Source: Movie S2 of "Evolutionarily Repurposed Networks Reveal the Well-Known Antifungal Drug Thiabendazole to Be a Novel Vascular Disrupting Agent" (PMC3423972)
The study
The authors used yeast drug-sensitivity data to pick out thiabendazole (TBZ), a long-used antifungal drug, and test whether it has any effect on blood vessels, using living frog embryos, cultured human endothelial cells and mice.

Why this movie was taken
It follows vessels over time in a living embryo exposed to the drug; Movie S1 is the companion movie of vascular development in the same line. The animal is a transgenic Xenopus laevis embryo carrying kdr:GFP, which labels vascular endothelial cells green; nothing else is labelled. TBZ is added at 250 µM; in the related experiments it is dissolved in 1% DMSO and given from about stage 41. Single panel, time-lapse confocal fluorescence, 110 frames. The paper says such imaging can run for up to 20 h, but the frame interval and total duration of this movie are not given, there is no clock or scale bar in the frames shown, and it is not stated whether the first frame is before or just after drug addition.

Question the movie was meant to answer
What, if anything, happens to the vessels and their endothelial cells over time in the presence of TBZ?

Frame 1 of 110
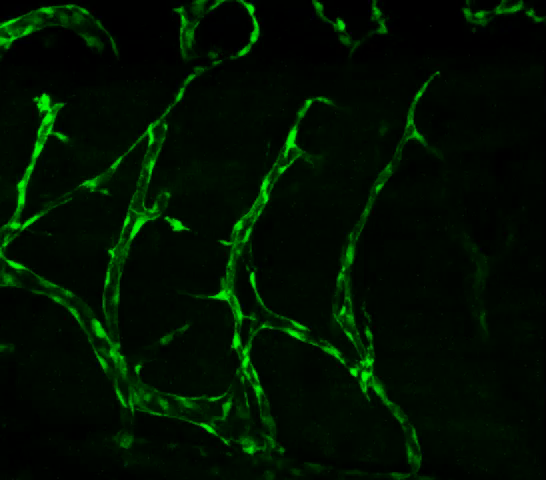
The endothelial cells here form the segmental vessels of a tadpole, probably the intersomitic vessels, which in Xenopus sprout from the posterior cardinal vein and climb between muscle blocks toward a dorsal connecting vessel [PMC1766927]. Normally VEGF signalling draws tip cells out of a parent vessel, stalk cells follow and hollow out a lumen, and neighbouring sprouts fuse. The tube then lasts only while its cells keep their junctions, their grip on the matrix, and a balance between cytoskeletal tension and adhesion. TBZ binds fungal tubulin, and the experiment asks whether it disturbs any of this in an animal. Because kdr:GFP marks only endothelium, blood, muscle and matrix are unseen.

At this point the network is largely continuous. Several segmental vessels and the cross-connections near their base have paired bright walls around a dimmer core, as expected of open tubes, although flow cannot be judged. The cross-connections are as wide as the segmental trunks or wider. Thin side processes and tapered, unfused ends look like sprouts, but one frame cannot tell growth from withdrawal; the slimmer vessels on one side are probably younger. A few endothelial cells already look detached between vessels, including one beside a short blunt branch. They could be joined by processes too thin or too deep to see, or could reflect normal remodelling or early drug action, since the time of TBZ addition is unknown.

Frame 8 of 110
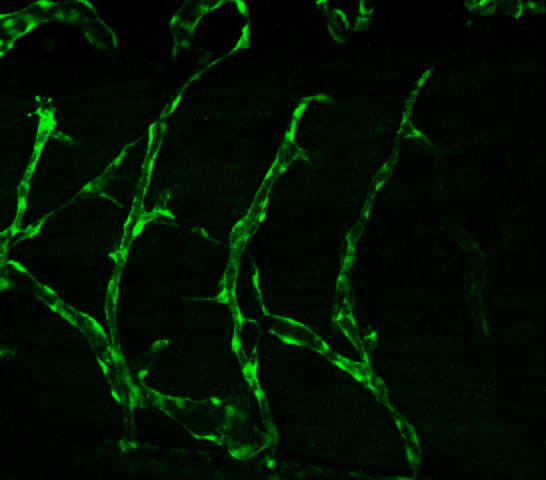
The network is now losing its cross-connections while the main segmental tubes stay continuous. The tube between the middle segmental vessel and its neighbour was broadly joined at first. Its upper arm lost its link to the middle vessel early, its lower arm narrowed to a fine thread, and its cells now cap a rounded stump. The wide basal connection still reaches both vessels, but its upper wall is fading where it joins the middle vessel and its floor is rounding into a sac against that vessel's foot. The diagonal vessel's upper end no longer visibly reaches its partner. Cells drawing back along the tube, with a tether stretching between them, suggest that contraction is overcoming junctions or matrix grip. Physiological pruning of poorly perfused links looks similar, so the drug's role is unproven.

Endothelial cells remain motile: the one beside the blunt branch has rejoined it, so it was not permanently lost. It leaves a slender piece behind, which stays linked by a fine process to the middle vessel. The first vessel's blind tip is shedding small beads, perhaps retraction debris or local cell death.

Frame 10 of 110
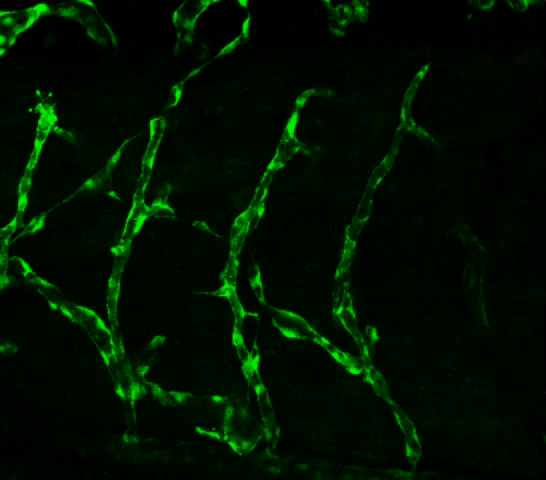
The loss of connections has now reached a main segmental vessel. The second one was still joined to its dorsal loop by a slender stretch, but that stretch has parted. It leaves a blunt lower tube and, above it, a compact endothelial cell still strung by a thin process to the dorsal side. My note that the main tubes stay continuous no longer holds.

The wide basal connection has also torn along its lower wall, leaving a fragment on the sac while the upper wall persists as a beaded strand. The fine tether between the middle vessel and its retreating neighbour is no longer visible, and the upright cell at that stump has shortened and thickened.

Cells on both sides of these gaps remain bright and mostly intact, which favours separation and retraction over widespread death. Excess actomyosin tension is a plausible cause: in cultured endothelium, microtubule loss can activate Rho. Neither tension nor Rho is measured here, and pruning remains possible.

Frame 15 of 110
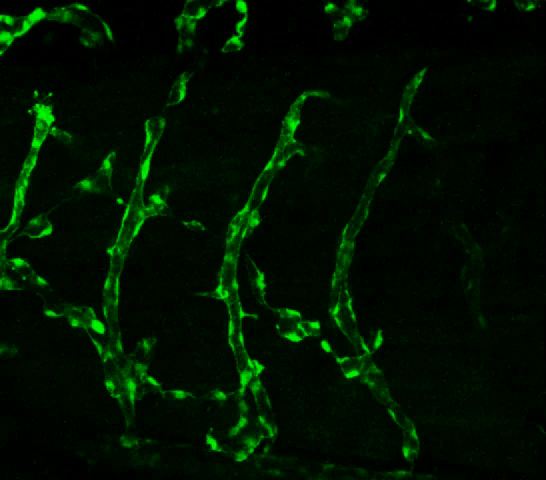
The endothelial tubes linking the segmental vessels are coming apart into separate groups of cells. The diagonal tube between the middle vessel and its neighbour first pinched, then parted, leaving a compact cluster and a short stump on the neighbour. The broad link between the first and second vessels has also broken into clumps, with at most a faint thread between them. The cell above the second vessel has lost its strand to the dorsal loop, whose end cells have drawn into a knob.

Cells round up beside each gap and brighten, probably because compaction concentrates their GFP. This fits cortical contraction overcoming junctions and matrix grip. Early death or mitotic arrest could also round cells, but few fragments appear.

The segmental trunks persist although they are no wider than some of the links that have failed, so they are perhaps better anchored or supported by flow. The basal strand still reaches the middle vessel as beaded cells, while the sac collapses beneath it. The upright cell keeps its tether to the diagonal tube's remnant and now reaches a fine process toward the middle vessel, so separated cells are not simply inert.

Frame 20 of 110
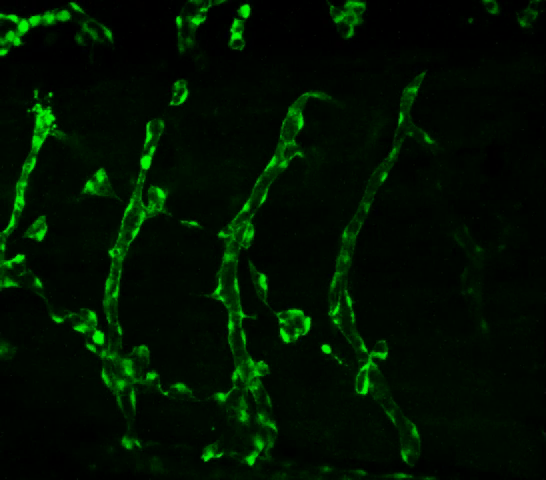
The separated endothelial cells are now rounding up individually, and the slender links between them are failing. The cluster left from the diagonal tube has compacted into a blunt, lobed group, still tethered to the spindle-shaped upright cell. The neighbour's stump has pulled back against its trunk, leaving a bright bead and a few specks in the gap. Between the first and second vessels, two cells that shared a thread have lost it and compacted, though one keeps a fine process toward the second vessel. Dorsally, formerly stretched cells now form rows of rounded beads.

Such scattered, simultaneous rounding fits a cell-wide rise in cortical tension or loss of matrix grip better than pruning of a few links, but neither is measured, and some fragments may be dying cells.

The trunks persist but are deforming. The second has thinned above its branch, while on the upper middle vessel wall cells are rounding out of the tube as ring-shaped bodies, so cells within a trunk show the same change as the loose ones. The basal strand now reaches the middle vessel only by a faint thread, and the sac's wall is breaking into clumps.

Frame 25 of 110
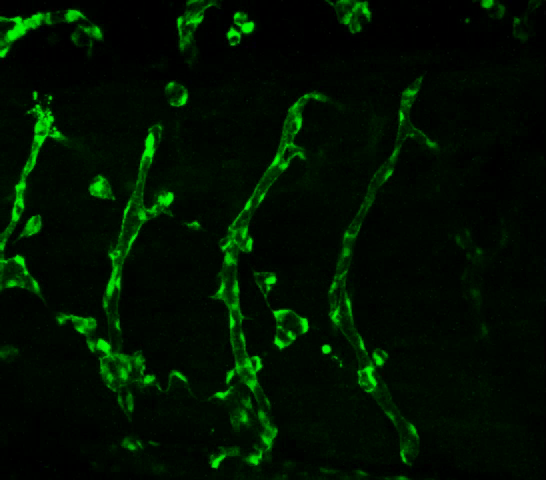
The endothelial cells are giving up more of their bridges, and the loss now reaches the feet of the segmental vessels. At the second vessel's base the downward limbs have shortened away from their bright foot, and the cells above have gathered into a compact cluster. The links that remain are stretched very thin: a fine thread still joins the first vessel's side cells to that base, and the basal strand to the middle vessel is a wavy thread with a barely visible stretch. The middle vessel's sac has lost much of its outline.

Freed cells keep rounding: the one above the second vessel has become a smooth sphere, and two beside the fourth vessel's waist have compacted. Without neighbours or matrix to hold it, a contractile cortex would produce this shape.

The diagonal-tube remnant goes the other way, opening into an angular cluster still tethered to the shortening upright cell. Such reshaping suggests live, contractile cells, though death elsewhere remains possible. The ring-shaped cells on the upper middle vessel have packed closer together. The trunks remain largely continuous.

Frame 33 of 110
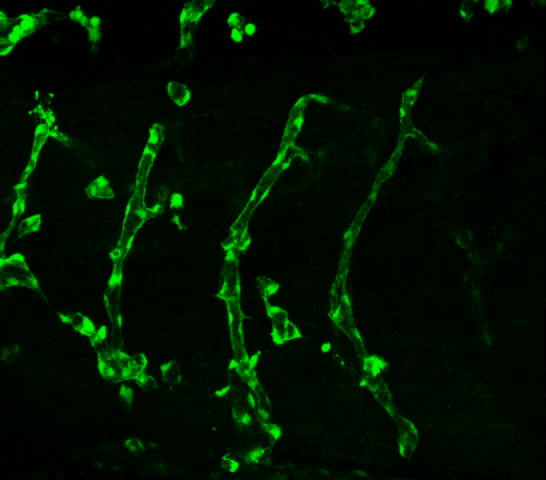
The endothelium has now lost the basal bridge between the second and middle vessels. A wavy thread still spanned the gap at first, then parted at the middle-vessel end. The arched cell left behind folded into a small ring and separated from the second vessel's base. Because that thread looked slack, steady pull between the trunks is an unlikely cause; contraction within individual cells or weakened attachment fits better. The slender link from the second vessel's side branch toward the middle vessel has gone too: its last cell lost both processes, and the branch's bright tip cell then broke away, leaving a dim stub. The middle vessel's foot and the dorsal loop have split into clumps.

Cells that remain joined draw together: the diagonal-tube remnant has moved toward the upright cell as their tether shortened, and the fourth vessel's waist cells have packed into a knot. The sphere above the second vessel has become somewhat angular again, so its rounding is partly reversible, which argues against early death there without excluding it. The trunk walls between these sites largely hold.

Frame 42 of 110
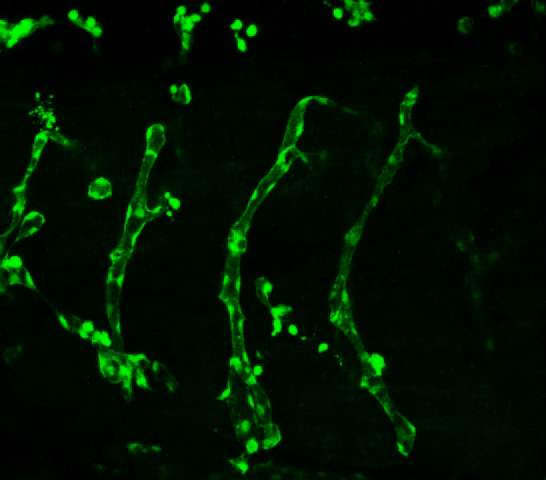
The endothelium is now mostly breaking up at the loose fragments and ends, while the trunks between them survive as tubes. Several isolated cells pinch into pieces: the cell above the second vessel gains a small round neighbour, and the diagonal-tube remnant sheds a bead and shrinks beside the upright cell. The second vessel's side branch reaches its tip cell again, and that cell and the last piece of the former bridge then round into beads at the branch's end. Blebbing from a contractile cortex or apoptosis could do this. In cultured endothelium another microtubule-disrupting drug, combretastatin, causes such blebbing through Rho kinase [PMC7303175], but that pathway is not reported here.

Cells that keep contacts tend to regroup. A clump beneath the second vessel's base is drawn back into the cluster, and the folded ring beside it stretches out toward the same cells. Cell adhesion and motility therefore persist.

The second vessel's upper end becomes a closed bulb and one limb of the middle vessel's foot rounds off, probably because wall cells seal the break, perhaps around trapped fluid. The fourth vessel's tapered tip withdraws slightly, and the dorsal loop's remnant becomes beaded.

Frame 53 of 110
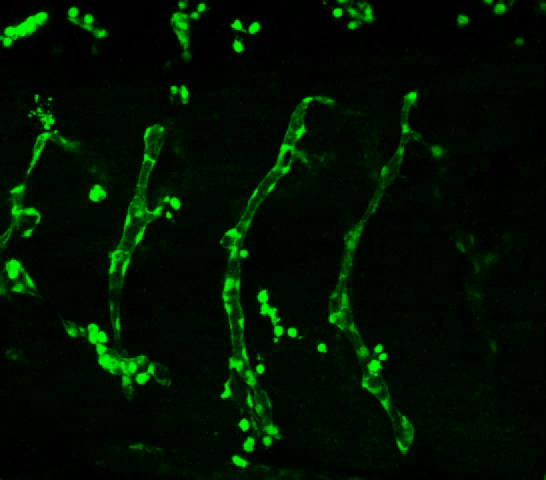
The endothelial cells left at open vessel ends and side branches are rounding into separate balls, while those wrapped around the trunks still hold a tube. The middle vessel's foot shows this best: one limb's wall cells drew down into a clump, then separated into spheres, and its companion's closed end collapsed into small bodies. The sealing I inferred there was therefore short-lived. The last thread from the first vessel's side cells to the second vessel's base has parted early in this interval. The open meshwork at that base has compacted, and the trunk above tapers almost to a thread.

Contacts fail cell by cell. The fourth vessel's waist knot splits into several spheres, and its side branch ends in a ball on a thin stalk. The upright cell shrinks into a beaded chain, and the hollow cell between the first and second vessels quickly becomes compact and lobed.

Weakened junctions and matrix grip under a contractile cortex would probably do this, with stretched tube-wall cells better braced by neighbours and basement membrane. The lobed, beaded cells could be blebbing or dying; kdr:GFP cannot tell.

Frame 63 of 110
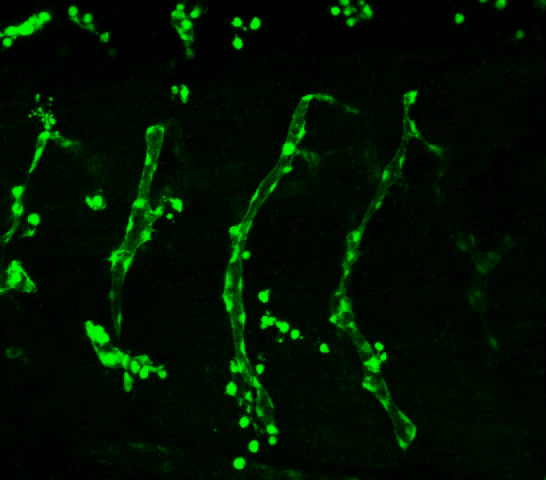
The endothelium is now dismantling its remaining open ends and side loops, while the trunks narrow in places but hold together. At the second vessel's base, the outlying cell is drawn into the cluster early on, and the thin-walled pouch on its other side later collapses into beads. The trunk above now tapers to a point that barely reaches them. The middle vessel's left limb stays open as a loop for most of the interval, then contracts within a frame or two into a sphere and small bodies, and the first vessel's side loop likewise closes into a ball. Thin sheets of endothelium probably fail this way once junctions or matrix grip give out under a contractile cortex.

Some attached cells still spread. The ball on the fourth vessel's side branch has stretched back into a tapered process, so that rounding was reversible, and the second vessel's wall has put out short spikes, either filopodia or retraction fibres. In the upper middle vessel, a gap between wall cells closes as one compacts, suggesting that the trunk walls are contracting too.

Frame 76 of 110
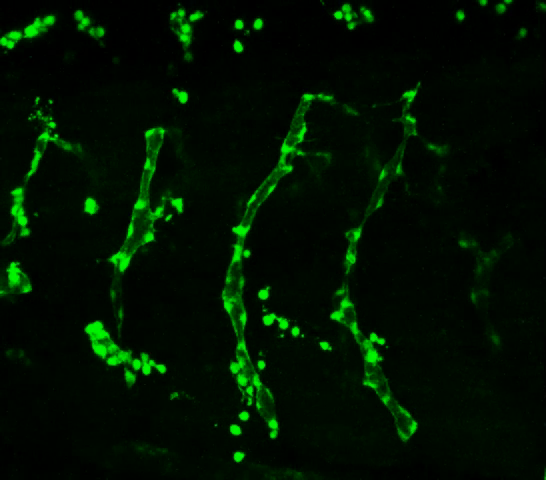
The breakup has slowed, and the surviving trunks combine local collapse with fresh protrusion. The fourth vessel's dorsal tip puts out a spike and then a fine process toward the middle vessel's side arm. The middle vessel's own processes sharpen into thin spikes. These cells can therefore still extend actin-based protrusions, although some spikes may be retraction fibres, and no new connection is evident. By contrast, the link to the fourth vessel's side process has faded.

Wall cells on the middle trunk briefly form a small pouch, then compact into a bright knot beside a narrowed stretch. The second vessel's lower trunk also thins and dims as cells bunch above it, which fits continuing contraction or weakened junctions and matrix grip.

A speckled body appears beside the middle vessel's foot and travels steadily toward the second vessel's base. It may be a macrophage carrying engulfed GFP debris, which would imply some endothelial death, but a migrating, damaged endothelial cell is also possible.

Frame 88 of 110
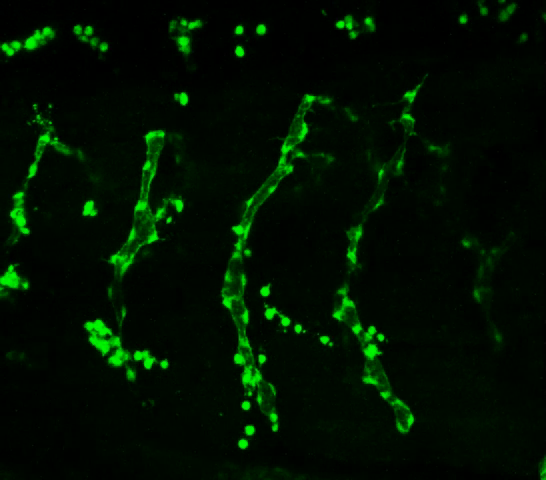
The endothelium continues to come apart slowly where its cells are already loose, while the anchored trunks mostly hold. The cluster at the second vessel's base changes from a smooth mass into distinct lobes and spheres, the pouch beside the first vessel collapses into a lumpy clump, and the isolated cell between those vessels becomes three-lobed. Weakened contacts under a contractile cortex probably still drive this, although blebbing or apoptosis would look similar. At the middle vessel's foot, the remaining meshwork draws into a knot and the freed spheres shift into a row beneath it.

The fourth vessel shows both sides of the balance: its dorsal spike lengthens, so at least that cell can still protrude, while its process toward the middle vessel fades and the stretch above its waist thins to a barely visible bridge. The second vessel's thin lower trunk, by contrast, is still tied to the base cluster by a fine strand that has become clearer.

The speckled body completes its crossing to the second vessel's base, dims beneath it, then drifts partly back. That wandering fits a patrolling macrophage, but doesn't identify it.

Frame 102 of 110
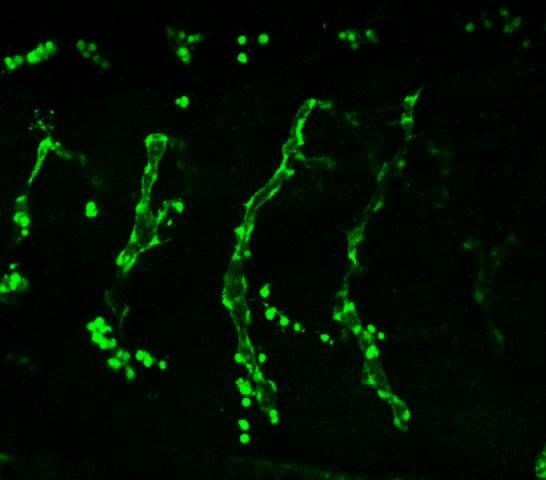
The breakup has now reached a main trunk: the second vessel's lower tube, already thin and dim, is all but cut off from the tube above. Its wall cells draw upward into a compact, bright end, mostly late in this interval. A pale, bowed remnant is left below, joined to them by no more than a faint neck, and the fine strand from this remnant to the base cluster weakens at the same time. The cluster itself splits into two groups. My view that the anchored trunks mostly hold therefore needs limiting. Thinning comes before failure here, perhaps because few cells share the load as junctions or matrix grip weaken under contraction, although wide links failed much earlier elsewhere.

The first vessel's upper cells likewise pull into a tapered body, almost losing the clump below. At the middle vessel's foot, a knot of cells detaches from the remaining limb, and the upper trunk narrows as its walls draw together.

Protrusion persists but is not rebuilding the network: the second vessel's wall extends a side spike, whereas the fourth's dorsal spike shortens. The fourth's narrow stretch has not failed; its thin bridge is clearer again.

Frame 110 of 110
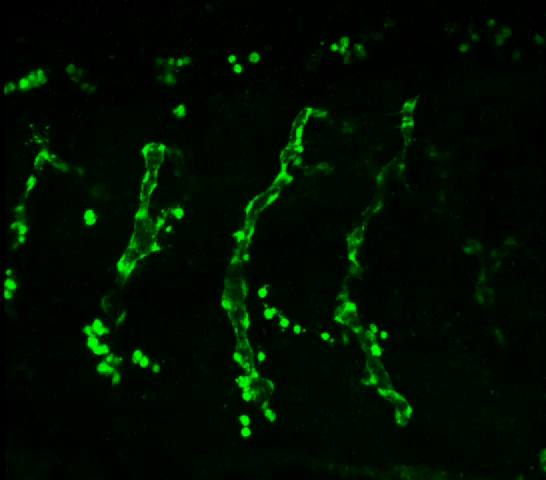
The endothelium ends the movie still disassembling, one cell at a time, with no vessel rebuilt. In the first vessel, the tapered upper cell bunches into a spindle-shaped body partway down its strand, while the clump below resolves into separate lobes. The second vessel's lower remnant draws in its strand and lets go of the base cluster, so that trunk no longer reaches its foot. Its side arm thins into beads and the nearby spike withdraws, so that protrusion led nowhere. The middle vessel's foot rounds into a hollow pouch, with freed spheres gathering against it, perhaps through residual adhesion. The dorsal cells shift ventrally together, farther than the trunks and the feet, so the embryo is probably bending rather than its cells migrating.

Overall, an almost continuous network has become isolated balls and shortened trunks. Cells usually separated, drew back and rounded while still bright, which fits lost junctions or grip under a contractile cortex better than death alone. Rho activation after microtubule disturbance remains a candidate; a ROCK inhibitor could test it. In Movie S1, the companion movie of normal development in this line, the vessels instead keep growing and joining, which makes ordinary remodelling an unlikely explanation.

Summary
Endothelial cells hold a vessel open through cell-cell junctions, grip on the matrix, and a balance between adhesion and cytoskeletal tension. Frame numbers are the only times available. At frame 1, kdr:GFP shows a nearly continuous network of segmental trunks, cross-connections and dorsal loops. By frame 8 cross-connections were thinning and withdrawing, and by frame 15 most had parted or were reduced to threads as their cells drew back and compacted beside the gaps. By frame 33 the last basal bridge between the second and middle vessels had gone; the last thread between the first and second parted just after frame 44. From frames 42 to 63, loose cells and open ends broke into bright balls, while most trunk walls held. Breakup then slowed, with frame-to-frame change falling to about half its early peak, and some attached cells still extended processes around frame 76. Between frames 88 and 102 the second vessel's thinned lower trunk was reduced to a pale remnant on a faint neck, and by frame 108 that remnant had let go of the base cluster. At frame 110 shortened, irregular trunks stand among isolated spheres, with no vessel rebuilt. Cortical contraction overcoming weakened adhesion is probably the cause, but neither was measured.

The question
In the presence of TBZ, an already formed network disassembles: endothelial cells separate, retract and round up, and tubes become discontinuous. Frames 1, 15, 42 and 110 show this clearly; frames 88 to 108 show a trunk failing. Cells usually parted while still bright and sometimes respread. Total GFP did not fall during the early breakup and declined only after about frame 70, so early breakup looks like loss of contact rather than simple killing; the late decline could be cell loss, bleaching or focus.

The companion movies strengthen the case that TBZ causes this. In Movie S1, of normal development in the same line, vessels stay joined, and the area of GFP nearly doubles over a similar number of frames. In Movie S3, vessels retract within the labelled 4 h of 250 µM TBZ, then spread and reconnect after washout, so many cells there survive. These are single embryos and no DMSO-only movie is available. This movie alone cannot show drug timing, mechanism, blood flow, reversibility or specificity for endothelium.

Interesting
1. Spheres left by the diagonal tube beside the middle vessel stay lined up along its former course (frames 76 and 110). Empty basement-membrane sleeves may hold them: in regressing rat vessels, disconnected endothelial cells are commonly bridged by collagen IV [PMC3655287]. The alignment is clear, the cause a guess. Sleeves need not guide regrowth, since regrowing corneal vessels mostly did not reuse them [PMC6863948]. Laminin or collagen IV staining before and after drug washout would test both points.

2. Most cross-connections fail before the trunks although several were as wide as the trunks or wider, so calibre alone does not protect a vessel. Flow, matrix support between muscle blocks, or the vessel's direction may matter. The trunk that does fail first thins. I am fairly sure of the order, not the reason. Imaging flow and matrix together, or stopping flow, would help.

3. Some cells respread or extend spikes while neighbours round up (the fourth vessel, frames 63 to 88). Actin-based protrusion may survive the drug. I am moderately sure, since some spikes could be retraction fibres. Live actin, microtubule and caspase reporters would separate protrusion, retraction and death.

